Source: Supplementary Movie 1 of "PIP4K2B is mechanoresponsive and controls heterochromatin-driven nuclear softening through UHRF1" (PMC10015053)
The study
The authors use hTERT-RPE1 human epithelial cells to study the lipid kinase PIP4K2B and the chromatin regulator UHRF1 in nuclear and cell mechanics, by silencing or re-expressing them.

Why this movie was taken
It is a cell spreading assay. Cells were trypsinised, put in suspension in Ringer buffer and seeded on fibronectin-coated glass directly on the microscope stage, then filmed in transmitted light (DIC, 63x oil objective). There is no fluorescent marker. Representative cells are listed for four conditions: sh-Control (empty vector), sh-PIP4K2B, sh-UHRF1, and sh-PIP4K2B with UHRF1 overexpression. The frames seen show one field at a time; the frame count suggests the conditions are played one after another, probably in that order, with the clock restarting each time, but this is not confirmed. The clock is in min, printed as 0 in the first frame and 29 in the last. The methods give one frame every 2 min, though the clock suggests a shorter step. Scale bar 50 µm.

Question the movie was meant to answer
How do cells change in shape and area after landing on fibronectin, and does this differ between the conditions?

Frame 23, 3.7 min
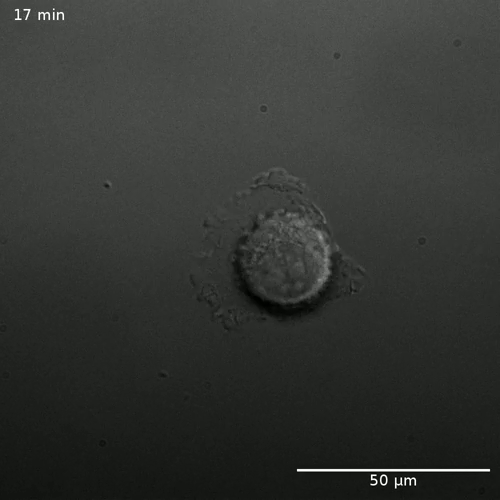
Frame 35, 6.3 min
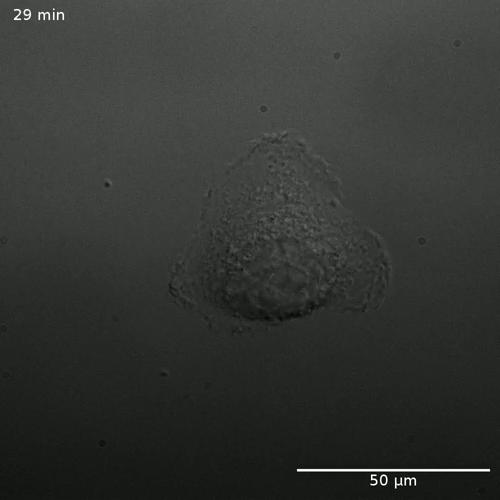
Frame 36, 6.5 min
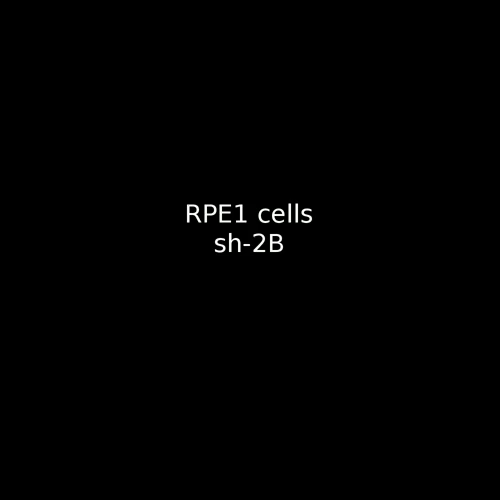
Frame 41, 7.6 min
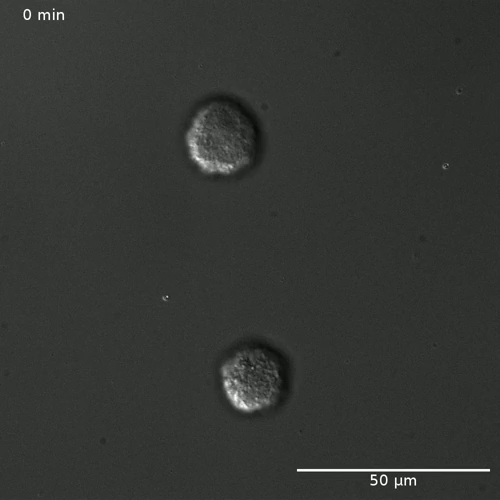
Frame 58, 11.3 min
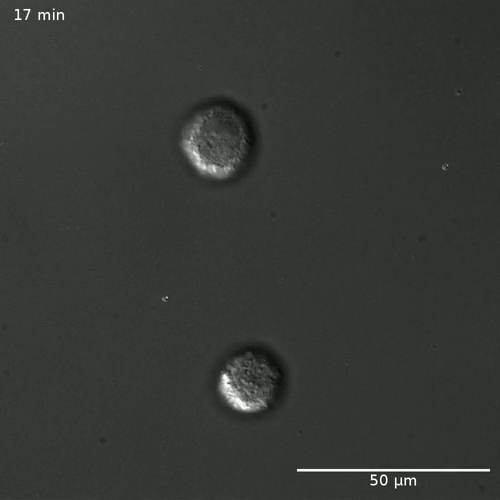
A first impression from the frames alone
Each spreading cell passes through a brief smooth, taut dome as its lamella encircles it, then its surface or contents turn rough and granular; the control body also shrinks. Seen: the control body is knobbly at 0-7 min, wide and smooth with a crisp rim at 11 min, then narrower and rough at 15-17 min while the sheet keeps its ground. The upper rescue cell has a smooth, crisp dome at 6-9 min and is granular from 13 min. The lower rescue cell is smooth at 2 min and granular by 6 min. Established knowledge: in spreading fibroblasts, fast spreading uses up folded membrane, tension rises, and exocytosis and myosin contraction follow. Inference: the smooth dome may mark that membrane-reservoir checkpoint, and the control's shrinking body the contraction after it. The PIP4K2B-silenced cells stay knobbly throughout, as if they never reach this point. The notes record the body narrowing but not this shared sequence. A shift in focal plane could also make a dome look smooth.

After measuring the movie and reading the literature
Spreading cells look smooth, then grainy, while flattening
Three of four cells filmed from early in spreading looked smooth for a few minutes and then grainy, but cells that hardly spread can look as smooth, so the look is not evidence of a membrane-tension checkpoint.

When rounded RPE1 cells land on fibronectin, does the body pass through a smooth, taut stage that marks exhaustion of folded membrane? The test this needs, tension or a z-stack, cannot be run on these movies, and the indirect tests do not favour it.

The appearance is partly real. Of four spreading cells filmed early enough, three look smooth while a thin sheet grows around them and then become grainy: both PIP4K2B-silenced, UHRF1-overexpressing cells in Movie 1 (texture 34-40 at 4-7 min, roughly doubling later; 45 at 4 min, then 81 at 8 min) and a YAP-overexpressing control in Movie 2 (19-23, then about 55). The fourth, the Movie 1 control, gets a crisp outline at 10-12 min, but granules are already visible inside and texture barely rebounds. Its body narrows from 26.4 to 19.2 µm and returns to 25.4 µm by 21 min. Whether the rescue cells do so could not be measured.

Cells that hardly spread are the natural control. Of five, two are smooth (UHRF1-silenced, 36-42; PIP4K2B-silenced in Movie 2, about 30-40), one intermediate and two textured, the PIP4K2B-silenced pair in Movie 1. So smoothness does not require spreading, and PIP4K2B silencing does not always leave cells knobbly.

The first reader worried about focus. A particle on the glass keeps its contrast, so the stage did not drift. The cell, however, changes height through a plane held at the glass. In the upper rescue cell and the YAP control the smooth body is a bright disc, early within a halo, and grain appears as brightness fades. I expected this optical account to hold generally; it did not. Texture rises as brightness falls in only two of the four cells (Spearman -0.72, -0.44) and not in the lower rescue cell or control (+0.25, +0.66). I therefore prefer flattening and optics mixed with real cell-to-cell differences at about 50%, with unfolding of blebs close behind and compatible. All causes are inferred.

The paper scores spreading at 0 and 30 min only; Fig. 5E, F and Supplementary Fig. 8 show end-point stills. Nearest known work measured spreading cells by AFM and found rough suspended membrane, use of reservoirs and an early drop in tension; others describe blebbing, flattening and contraction phases and surface stored in blebs. The tension-peak papers could not be opened.

Verdict: an ordinary appearance, no evidence for a checkpoint. One reversible narrowing in one cell is all that remains, and a thinning skirt would mimic it.

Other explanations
(a) Membrane reservoir exhausted, tension peak, then exocytosis and contraction: about 10%. For: blebs vanish as the sheet encircles the upper rescue cell; published biology. Against: 2 of 5 cells that hardly spread are equally smooth; the control interior is never really smooth. Tension, exocytosis and myosin unmeasured, so not excluded.
(b) Real unfolding of blebs and microvilli, no checkpoint: about 30%, and compatible with the best explanation. For: visible bleb loss; rougher suspended than spread membrane is published. Against: does not by itself explain later grain.
(c) Stage defocus or illumination: under 5%. Against: particle contrast has no step.
(d) Remaining about 5%: chance differences between single representative cells.
For the control narrowing: transient re-rounding or contraction, or a thick skirt thinning so that the visible edge jumps inward. Frame 20 shows an inner disc within a fading outline (favours skirt); the dark halo and bright rim return at frames 21-23 (favours re-rounding). Not separable.

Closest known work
Nearest, opened by keyword: PMC3728925 (MDCK II, AFM). Same: suspended cells have rougher membrane than spread ones, reservoirs are drawn on, blebs are transient. Differs: finds a transient DROP in tension early, not a peak; no DIC texture sequence.
PMC2581916 (by keyword; fibroblasts). Same: early blebbing, fast spreading with body flattening, then force jump and periodic contractions; mentions rising membrane tension as a possible trigger. Differs: edge velocity and traction; contractions have a period of about 18 s, not minutes.
PMC4807848 (by keyword; CHO). Same: rounded cells store several-fold excess surface in bleb-like protrusions; only fully spread cells are smooth. Differs: rounding.
Gauthier 2009, 2011 and Norman 2010 could not be opened; the tension-peak sequence rests on established knowledge. Erickson & Trinkaus 1976 is known only from the reference list of PMC4807848.
Left as new: only a minutes-long reversible narrowing in one control cell; smoothing and flattening are ordinary.

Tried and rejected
- First particle coordinates were wrong (empty patches); corrected in a check.
- Automatic outline of the lower rescue cell left the body; hand-set centres used, no area reported. Early outlines in the upper rescue and control cells failed.
- Spearman -0.84 for the upper rescue cell divided texture by brightness, so was partly built in; redone with absolute texture in all ten cells, which gave mixed signs and lowered my confidence from 70% to 50%.
- Rescue-cell widths unusable; an earlier statement that neither rescue cell narrows is withdrawn.
- 'Silenced cells stay knobbly': true in 2 of 3 PIP4K2B-silenced cells without rescue or YAP, false in Movie 2.
- Stage defocus tested and rejected.
- Sheet area and edge speed not measured; timing of encirclement is by eye.

